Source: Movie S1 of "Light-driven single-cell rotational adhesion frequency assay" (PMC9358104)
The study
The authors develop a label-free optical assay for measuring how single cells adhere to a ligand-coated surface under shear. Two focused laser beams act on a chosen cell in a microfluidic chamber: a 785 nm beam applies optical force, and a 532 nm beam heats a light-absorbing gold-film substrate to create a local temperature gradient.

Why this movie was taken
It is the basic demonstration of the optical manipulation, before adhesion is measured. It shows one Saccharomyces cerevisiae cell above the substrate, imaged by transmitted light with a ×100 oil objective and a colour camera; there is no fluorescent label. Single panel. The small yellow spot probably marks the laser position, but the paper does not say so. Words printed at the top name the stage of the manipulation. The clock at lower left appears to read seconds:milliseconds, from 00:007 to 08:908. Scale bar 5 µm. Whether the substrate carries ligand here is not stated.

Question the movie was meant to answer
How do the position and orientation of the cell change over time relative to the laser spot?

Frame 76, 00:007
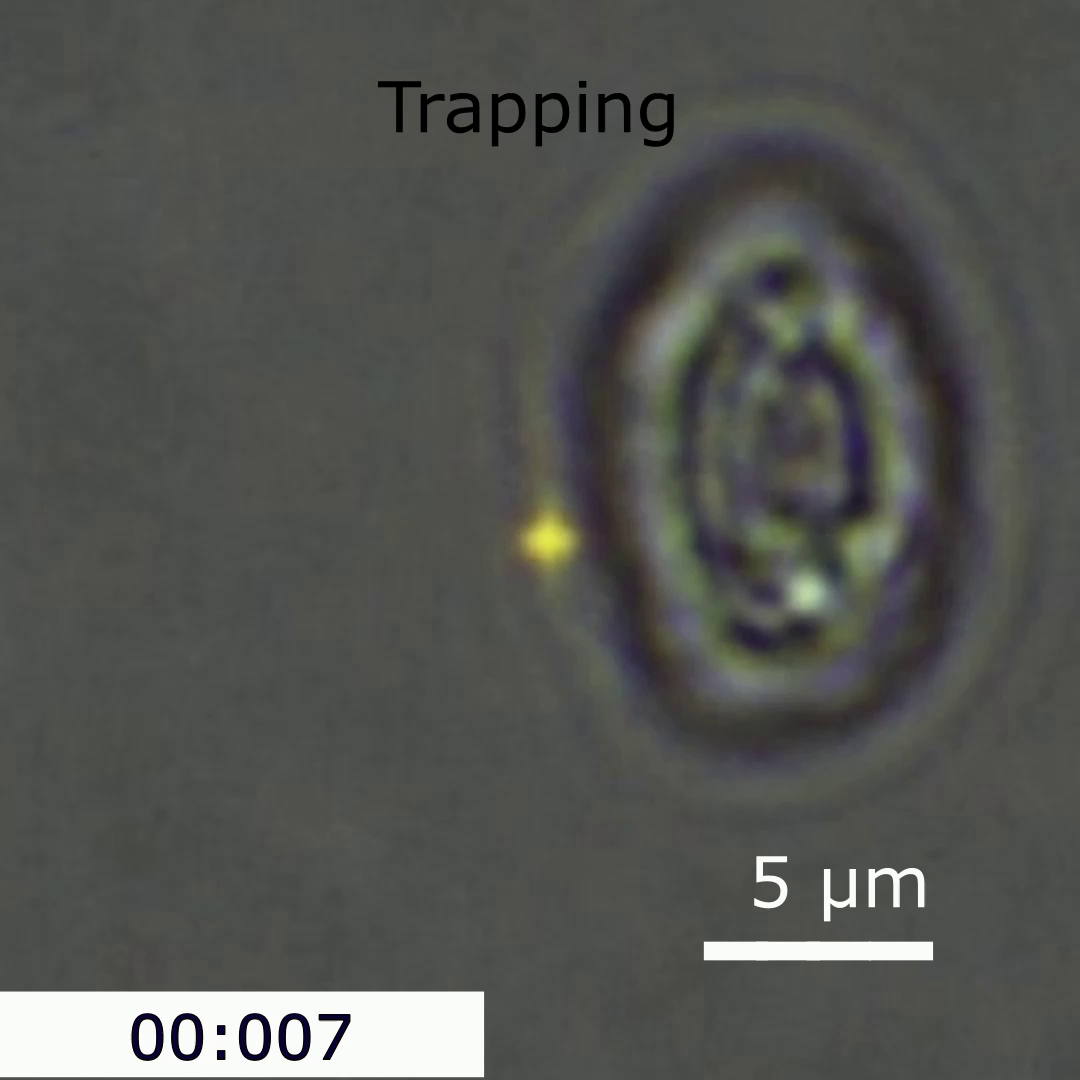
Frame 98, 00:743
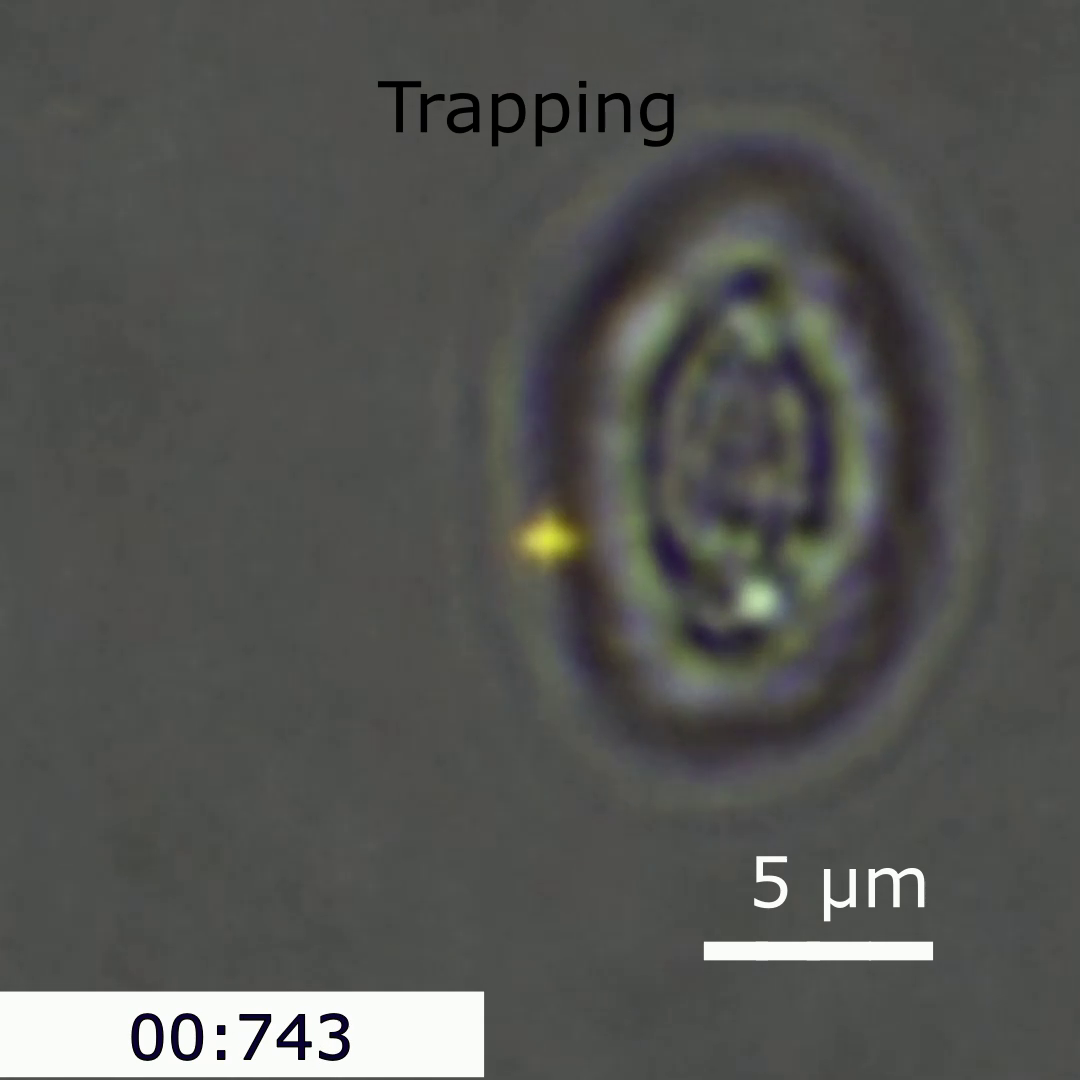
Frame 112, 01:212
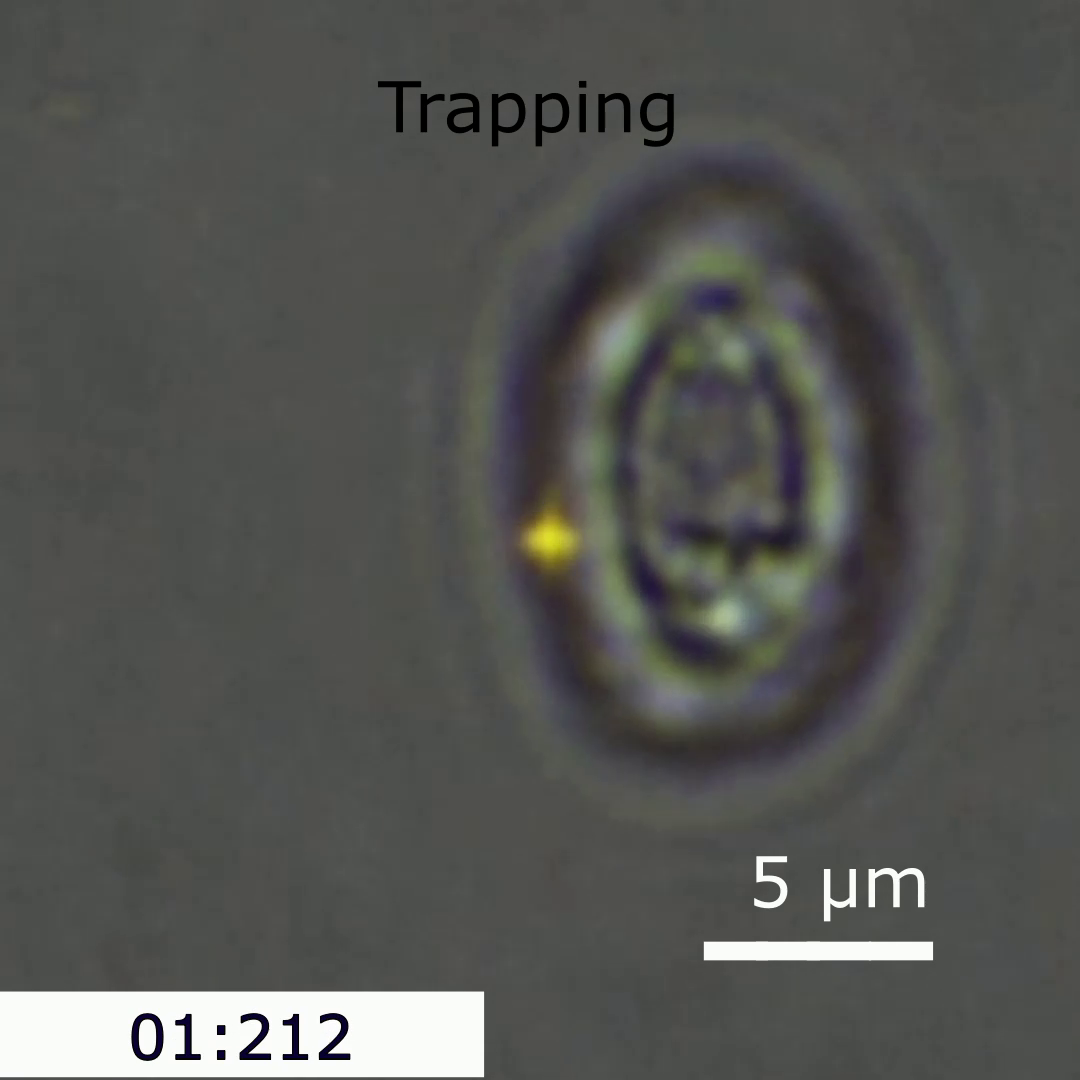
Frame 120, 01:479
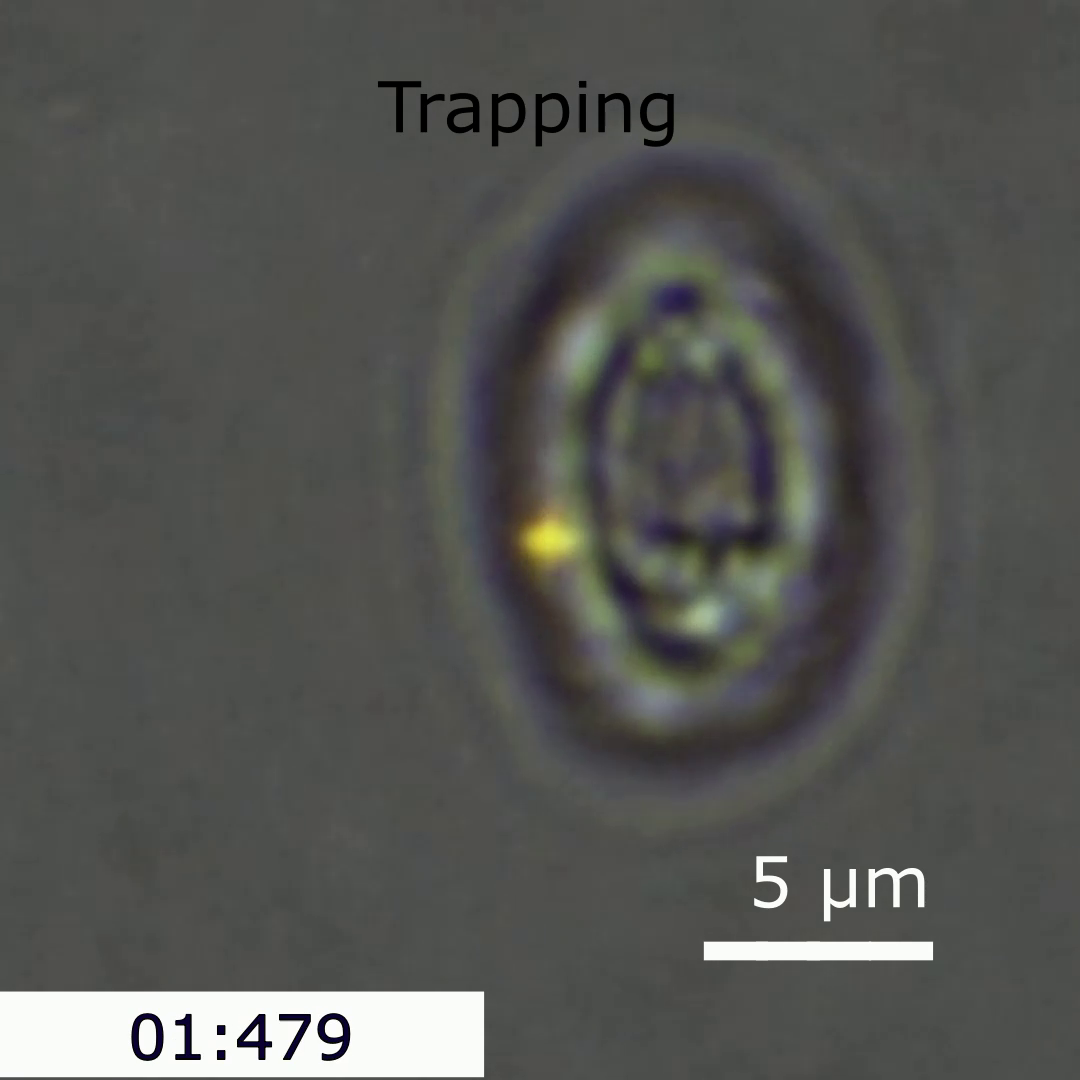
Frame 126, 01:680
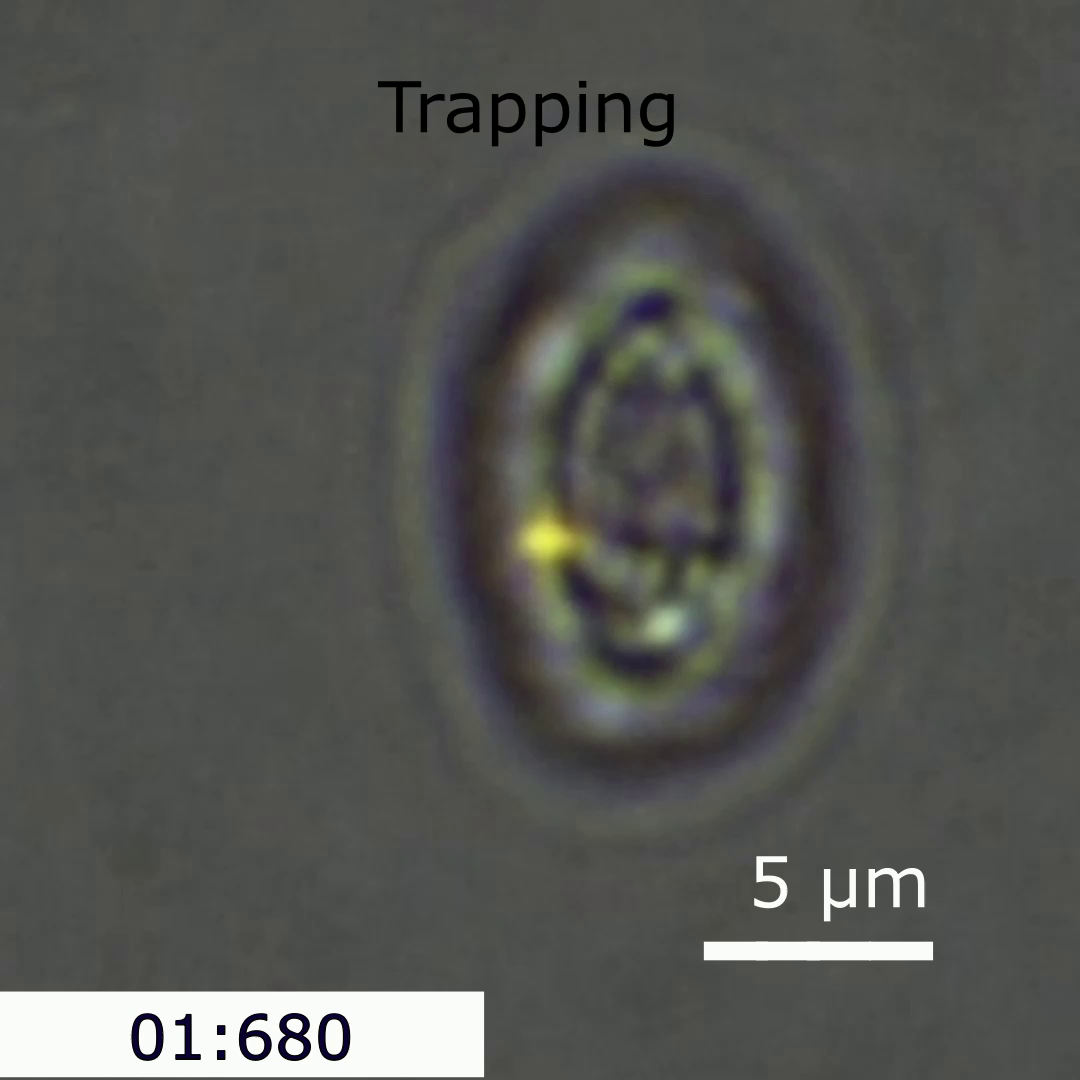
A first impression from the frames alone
Approach speed follows roughly an inverse-square law of distance, suggesting a long-range heat-driven pull already acting under 'Trapping'. The cell's centre is about 5.2, 4.5, 3.9, 3.2, 2.5 and 1.8-1.9 µm from the marker at 0.01, 0.74, 1.21, 1.48, 1.68 and 1.81 s. The cube of that distance falls nearly linearly with time, by about 70-75 µm³/s, so closing speed goes roughly as 1/d². A small heated spot on a surface gives a temperature gradient that falls as about 1/r², so thermophoresis or thermo-osmotic slip would give this law. A focused-beam gradient force should be almost absent until the beam overlaps the dense body. The inference is that heating contributes to capture from several micrometres away, either from the 532 nm beam or from gold absorbing 785 nm light. My notes credited the late acceleration mainly to optical overlap, so this is an alternative reading. Caveats: there are only five intervals, the motion is halting, the cell is as large as the distances, and a stage shift is not excluded.

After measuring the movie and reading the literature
Yeast speeds up as it nears laser spot
In three of three movies that show an approach, a yeast cell moves toward the laser spot and speeds up as it gets closer, roughly as one over distance squared in the two without a visible stage move; whether heat or light pulls it was not tested.

The decisive tests, each laser alone and bare glass, are not in these movies. What follows is therefore about motion, not cause.

The cell really does speed up as it nears the laser. Tracking all 28 distinct images of the approach gives a centre-to-marker distance falling from 5.19 to about 1.5 µm in 1.81 s, and its cube falls almost in a straight line (R2 0.9925, 75 µm3/s). The first reader's curve survives dense tracking, with small differences late on. The cell then stops about 1 µm from the marker.

The law is less secure than the curve. In this movie alone, steady drift plus a short-range force at overlap fits as well (AICc -147.2 against -147.5), and better in x alone. The fitted speed exponent is 1.8 (95% 1.4-2.6). Constant speed is rejected; other curves cannot be separated beyond 3 µm.

Three of three movies with an approach show acceleration toward the marker, one cell each, from three directions. Movie S2 is the useful one. It starts 7.8 µm away, with the marker well outside the cell, and its mean inward speed rises from 0.7 µm/s near 7 µm to 1.2 at 5-6 µm and 2.3 at 3-4.6 µm. That argues for a pull reaching several micrometres. It is noisy: the cube law leaves 0.31 µm of scatter, and I did not fit the overlap model there. In Movie S4 the background shifts in steps by about a third of the cell's travel: the stage was moved, and the corrected slope is only -1.2. The same test finds no moving texture in S1 or S2, and an S2 speck stays within a pixel. I could not show that this static texture lies on the substrate.

What pulls? The paper already says thermo-osmotic force attracts the cell and thermophoretic force repels it. But it assigns trapping to the 785 nm beam, and Fig. 2b draws that beam alone during 'Trapping'. My rough estimate, with a coefficient from another gold surface and an assumed 10-20 K, gives v d^2 of 13-27 µm3/s, near the fitted 25 and 36. Heat could suffice; it is not shown to act. The force needed is only about 0.1 pN, which the broad cone of a high-aperture beam might supply. Clear rotation begins at capture, a weak hint against strong heating earlier.

I call the observation confirmed, a long-range pull likely (70%, mainly on one movie) and its heat origin undecided (40%). Thermo-osmotic flow toward a heated spot on gold is known (PMC8813924). What is left as new is a modest approach curve for yeast.

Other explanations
Optical force alone (785 nm), about 35%. For: the paper assigns trapping to it; drag is only about 0.1 pN (my Stokes estimate); a NA 1.3 beam focused on the substrate is broad at the height of the cell body; drift plus overlap ties with or beats the cube law in S1. Against: S2 already speeds up between 7.7 and 4 µm, where a 0.6-1 µm waist should hardly act.
Stage movement or operator steering, about 15% as main cause in S1/S2. For: shown in S4 (background steps 0, 4-5, 7, 11, about 30 px), and Methods list a motorised stage. Against: no moving texture in S1 or S2 by the test that finds it in S4. Unresolved: static texture may be in the camera path; the S1 match also weakens from frame 130 in one patch, and S2 from frame 208, as the cell halo probably enters.
Residual chamber flow, about 5%. Against: acceleration, three directions, arrest at the marker.
Heat from 785 nm absorbed by gold: not separable; the paper calls the film mostly transparent there.
Tracking artefact, under 2%: methods agree.

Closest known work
Nearest opened: PMC8813924 (passages read). Laser-heated gold film drives thermo-osmotic flow that moves nano-objects near the surface; radial flow profiles measured, speeds to several 10 µm/s, chi about 10e-10 m2/s. Same: proposed mechanism. Differs: gold nanoparticles, not a micrometre-scale cell, and no capture curve in the passages read.
PMC7615027 (opened, passages): hydro-thermophoretic trap beside a hot spot, citing work on living cells; concerns rotation of trapped particles.
PMC7644619, PMC13381599, PMC10447564: search abstracts only; heat-driven movement or rotation of beads and cells.
Left as new: only a dense approach curve for yeast, with one replicate without a detected stage move. Mechanism is not new and not shown here.

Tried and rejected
First segmentation clipped at the text and lost the marker notch; replaced. A check produced nothing. Ellipse fits with large residuals were replaced by template tracks. Aligning movies by the out-of-focus ring failed, so the origin of the static texture is unresolved. Speck correlations for S1 and S3 in a check included the clock-box edge and are void; the averaged S1 pictures show the speck in the same place early and late. The S2 speck test is valid: within 1 px to about frame 245. 1/d^2 from S1 alone rejected as proof. S4 rejected as a clean replicate; its stage value at frame 130 was interpolated by hand. Absence of rolling rejected as strong evidence against heat: the S1 early-template match falls slowly from 0.98 to about 0.8, partly because the marker enters it, and S2 early matches are only 0.6-0.8. The earlier wording 'v d^2 nearly constant' was dropped: S2 spans 16-64.

